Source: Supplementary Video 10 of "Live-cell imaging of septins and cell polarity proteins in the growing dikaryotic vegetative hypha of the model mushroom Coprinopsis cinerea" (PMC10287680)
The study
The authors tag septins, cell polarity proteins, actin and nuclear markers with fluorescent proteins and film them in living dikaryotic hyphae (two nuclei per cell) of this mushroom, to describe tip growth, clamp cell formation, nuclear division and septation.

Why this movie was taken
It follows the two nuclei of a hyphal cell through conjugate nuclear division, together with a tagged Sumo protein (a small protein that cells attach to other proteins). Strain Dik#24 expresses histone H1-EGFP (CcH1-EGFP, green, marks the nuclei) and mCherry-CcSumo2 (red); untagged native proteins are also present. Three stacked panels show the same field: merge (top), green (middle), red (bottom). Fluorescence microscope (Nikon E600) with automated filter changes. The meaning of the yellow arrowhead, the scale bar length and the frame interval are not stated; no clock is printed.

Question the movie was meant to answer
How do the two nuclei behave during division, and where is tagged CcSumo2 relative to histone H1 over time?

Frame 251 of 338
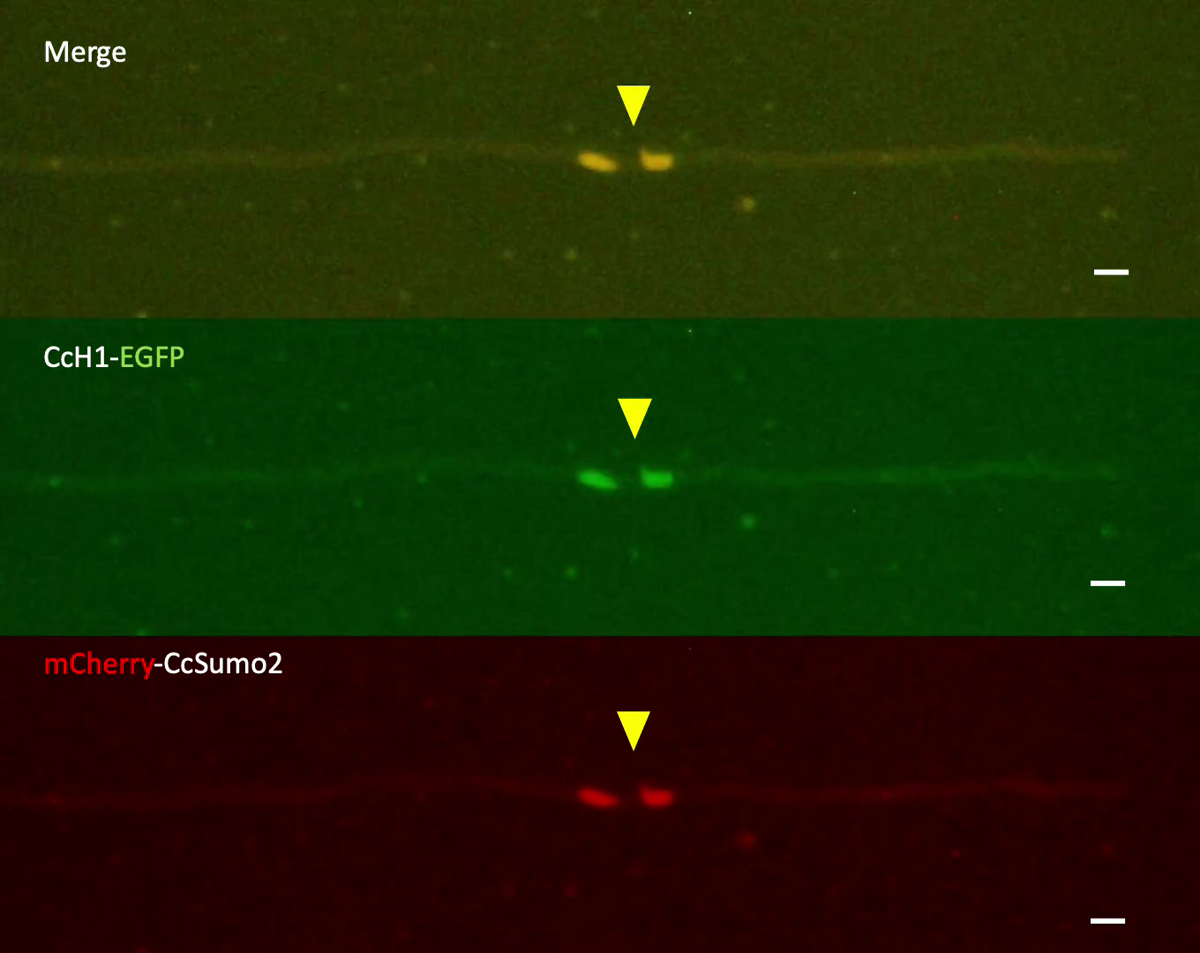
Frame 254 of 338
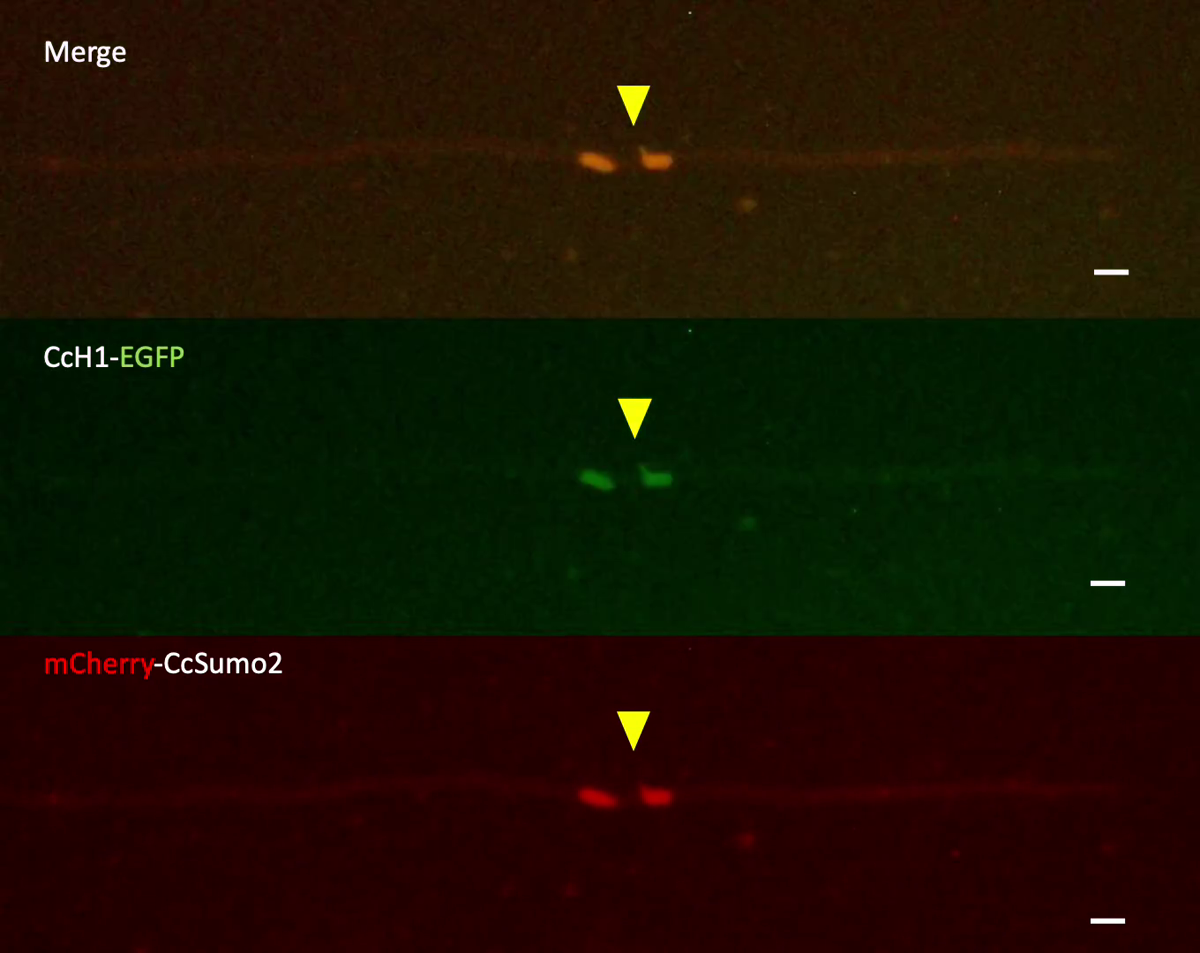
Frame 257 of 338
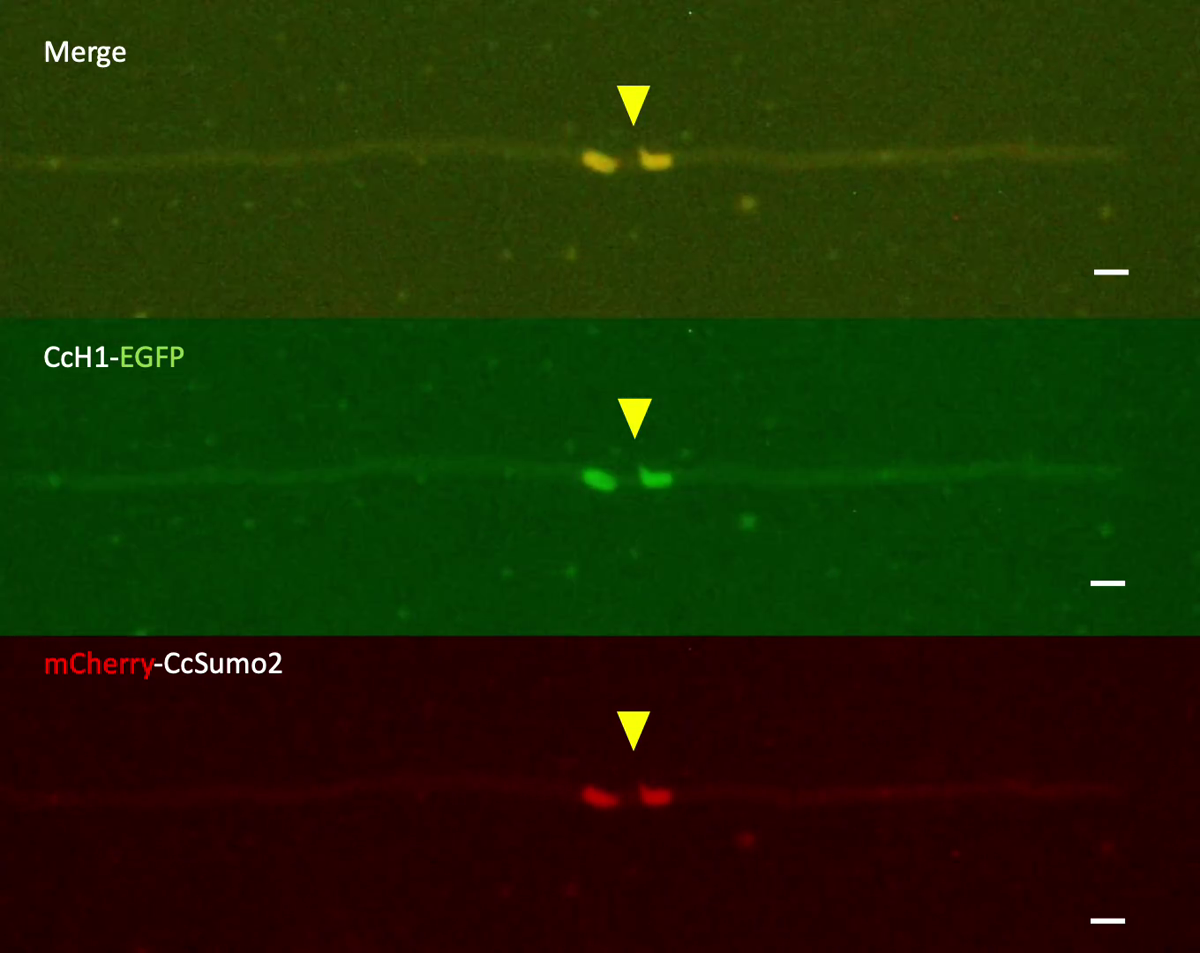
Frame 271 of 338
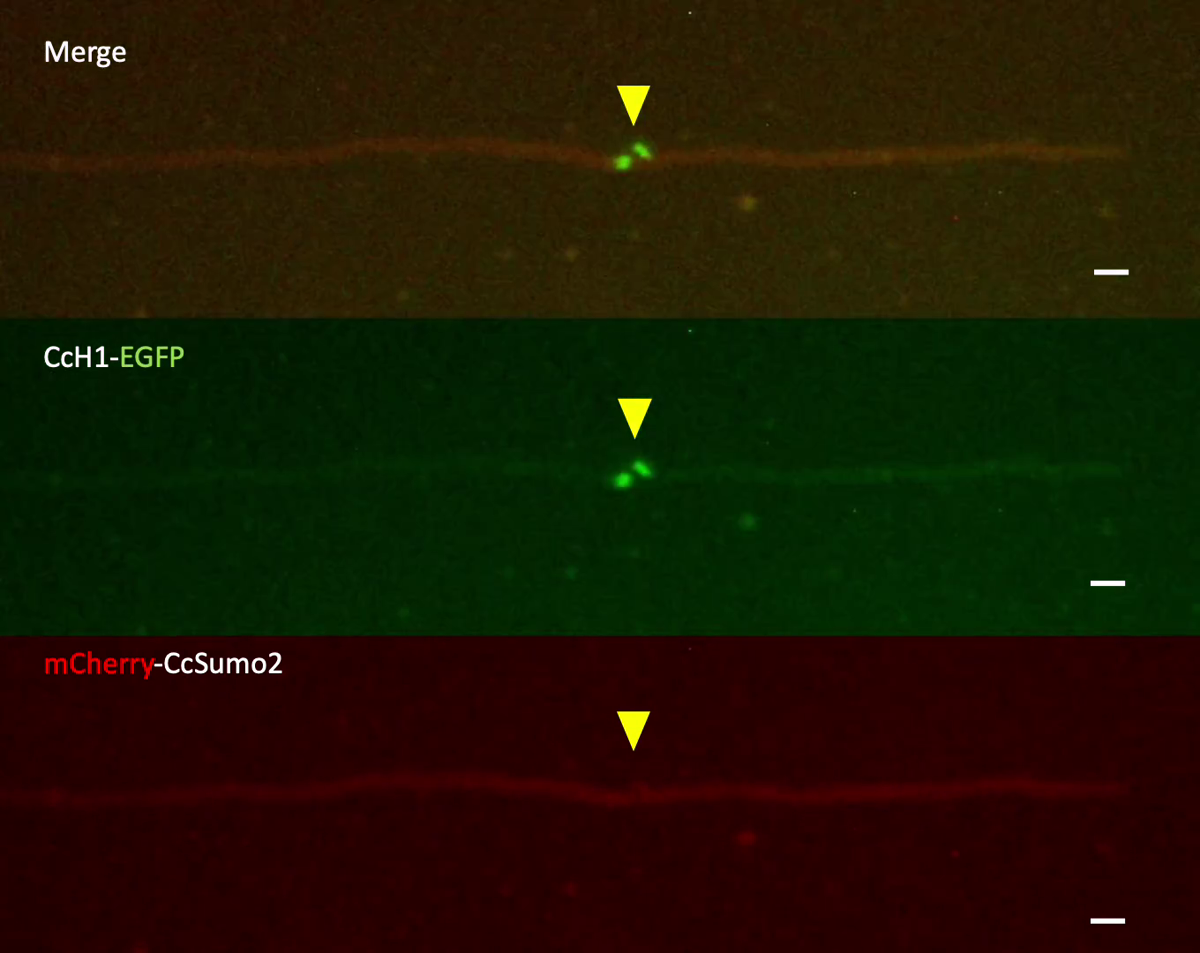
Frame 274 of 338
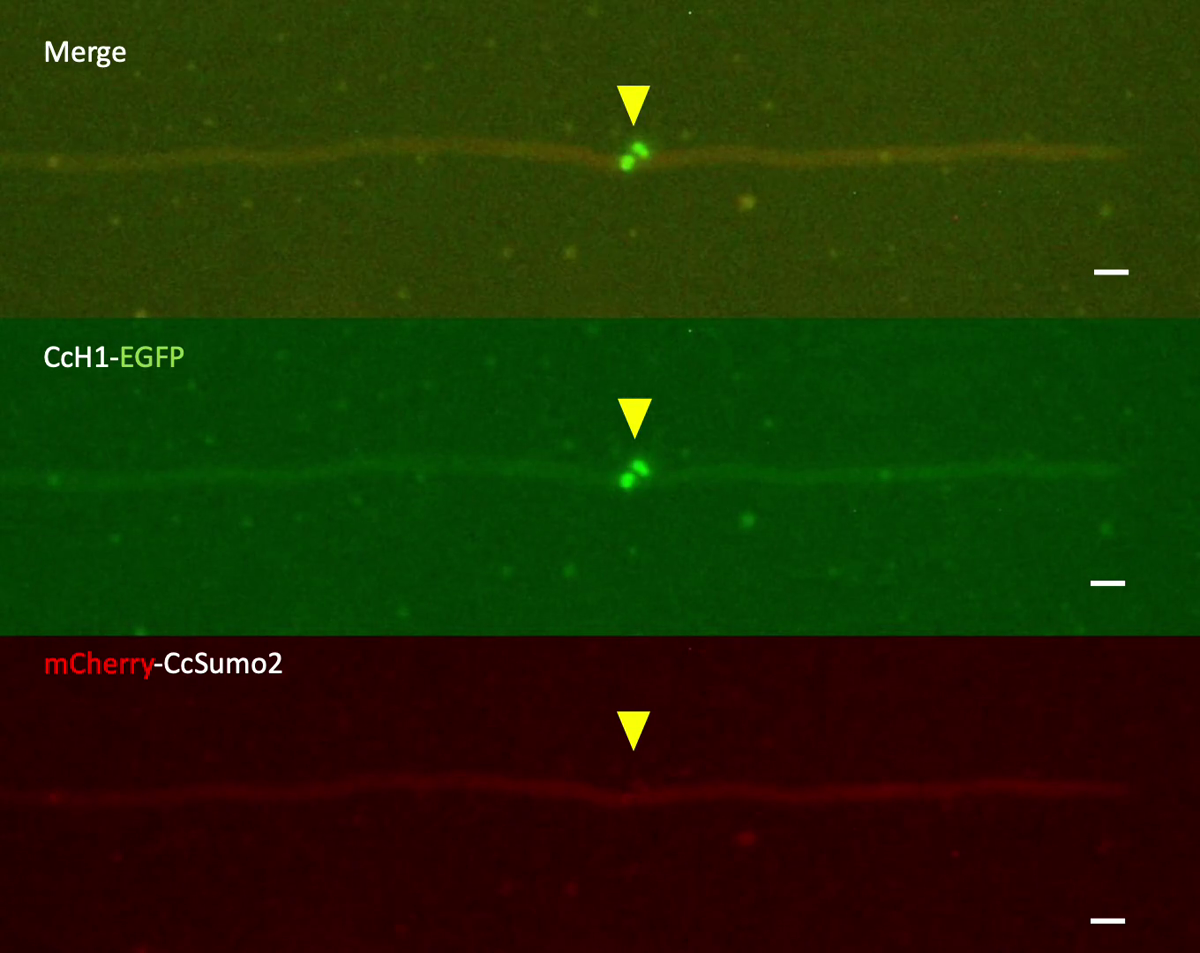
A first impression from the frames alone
Nuclear CcSumo2 is released abruptly, one nucleus at a time, before the chromatin finishes compacting. Seen: at 257 both nuclei are full of CcSumo2. By 265 neither has a distinct CcSumo2 body and the hyphal cytoplasm is brighter, while H1 stays on chromatin. At 265 the rear nucleus is already a compact spot and the front one is still an L-shaped, stretched mass. My earlier notes place the rear loss near 260 and the front loss near 264, about one minute apart. Known: some basidiomycetes open or rupture the nuclear envelope in mitosis. Inference: each nucleus loses its barrier on its own trigger although they share cytoplasm, and loss of SUMO retention precedes full condensation. That makes CcSumo2 an early marker of mitotic entry. De-SUMOylation of retained proteins could give the same picture.

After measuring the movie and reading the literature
Paired fungal nuclei empty one after the other
In one filmed mushroom cell, the rear of its two nuclei spilled its tagged Sumo protein into the cytoplasm while the front nucleus still held all of its own, and the front one followed less than two minutes later, before its chromatin had finished shrinking.

What could not be tested comes first. No envelope marker, pore marker, inert nuclear reporter or conjugation-dead Sumo was filmed, so the cause of release is inferred. And one of three cells in which order could be read, movie 9, shows no stagger.

The observation itself stands, in one cell. Movie 10 has one image per minute, each repeated about 3.5 times in the file, so the event spans four exposures: 257, 260, 264 and 267. At 257 both nuclei are full of CcSumo2. At 260 the rear nucleus has fallen from 102.7 to 44.5 red units while the front is unchanged (108.8, 113.7). At 264 the front is at 38.9. Red background is flat. The lag is above zero and below two minutes.

The protein moves into the cytoplasm. At 260 a plume sits beside the rear nucleus and fades to nothing farther along; after the front empties, both sides brighten and even out. Total midline red is equal at 257 and 260, then rises 13%, so the balance is only approximate.

H1 stays on chromatin. Its area is down 11% (rear) and 23% (front) in the image where each nucleus has lost most Sumo, and keeps shrinking afterwards. So release precedes the end of compaction. Whether it precedes the start is unresolved.

Movie 3 gives a reciprocal test. Septins, normally shut out, fill the rear nucleus about 50 s before the leading one, though the two fillings overlap. This favours barrier loss over de-SUMOylation alone, and repeats the rear-first order. In movie 9, CcSumo1 leaves overlapping nuclei together over about 80 s, the front perhaps slightly earlier, and total red declines. Movie 2 shows sudden filling without a readable order. The count is 2 of 3 scorable cells: enough to say the nuclei can open in turn, not that they always do, or in a fixed order.

Separate triggers are not shown. One shared signal meeting two local thresholds, position at the clamp, nuclear genotype or chance would fit.

The paper already reports that both Sumo proteins leave nuclei in mitosis and that the envelope probably opens. In the parts I read, it gives no lag, order, plume or timing against compaction. Fig. 4, from movie 3, was read by caption only. Leakage of a nuclear protein at mitosis is known in Cryptococcus. Three narrow searches found no staggered dikaryon. This is a modest extension that needs many divisions at about 5 s sampling.

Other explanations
1. De-SUMOylation or loss of retention with an intact barrier. For: Sumo is small, no conjugation-dead control was filmed, and movie 9's loss is gradual. Against: septins enter nuclei at the comparable stage in movies 3 and 2. About 0.17 as main cause.
2. Focus, bleaching or display scaling. Against: front nucleus, debris and red background unchanged at 260 while the rear drops 57% and cytoplasm gains. About 0.02.
3. Repeated or compressed frames faking a lag. Against: 260 and 264 are distinct exposures and the plume agrees. About 0.01.
4. For the order: chance. Rear first in 2 of 3 scorable cells, none in the third; two cells with the same order would arise by chance half the time. Not excluded, about 0.6.
5. For the order: position at the clamp, or nuclear genotype. Not distinguishable; nuclei were not identified by mating type.

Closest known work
Nearest opened: PMC10287680 (source; passages and Fig. 3). Same cell type and strain; already reports Sumo loss from nuclei in mitosis and probable envelope opening. Left as new: the two nuclei emptying at different times in one cell, the cytoplasmic plume, and Sumo loss before the end of H1 compaction.
PMC6392335 (opened, keyword passages): Cryptococcus neoformans, also a basidiomycete; nuclear PCNA-GFP leaks into the cytosol at envelope breakdown. Same kind of leak; no paired nuclei described in what I read.
Not opened, abstracts only: PMC8834467 (Dictyostelium semi-closed mitosis; cites Aspergillus pore disassembly), PMC8823707 (barrier lost early in prophase in vertebrate cells), PMC13408688 and PMC10470535 (asynchronous Plasmodium nuclei in shared cytoplasm).
The source's reference 55 on A. nidulans SUMO was not found or read.

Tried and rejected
Bleaching, focus and gain as causes (flat red background, unchanged front nucleus). Repeated frames as the cause of the lag. Movie 9 as a repeat: nuclei fade together, gradually, with the front if anything slightly earlier. Movie 2: void gone between 197 and 198, order not assignable. Movie 1: too grainy, not scored. Movie 11: no barrier marker; both chromatin masses compact nearly together at 40 s sampling. First crop of movie 3 missed the hypha, redone in a check. A fixed rear-first rule and separate triggers: dropped as unproven. Movies 4-8 and 12-14 not opened (limit of five).

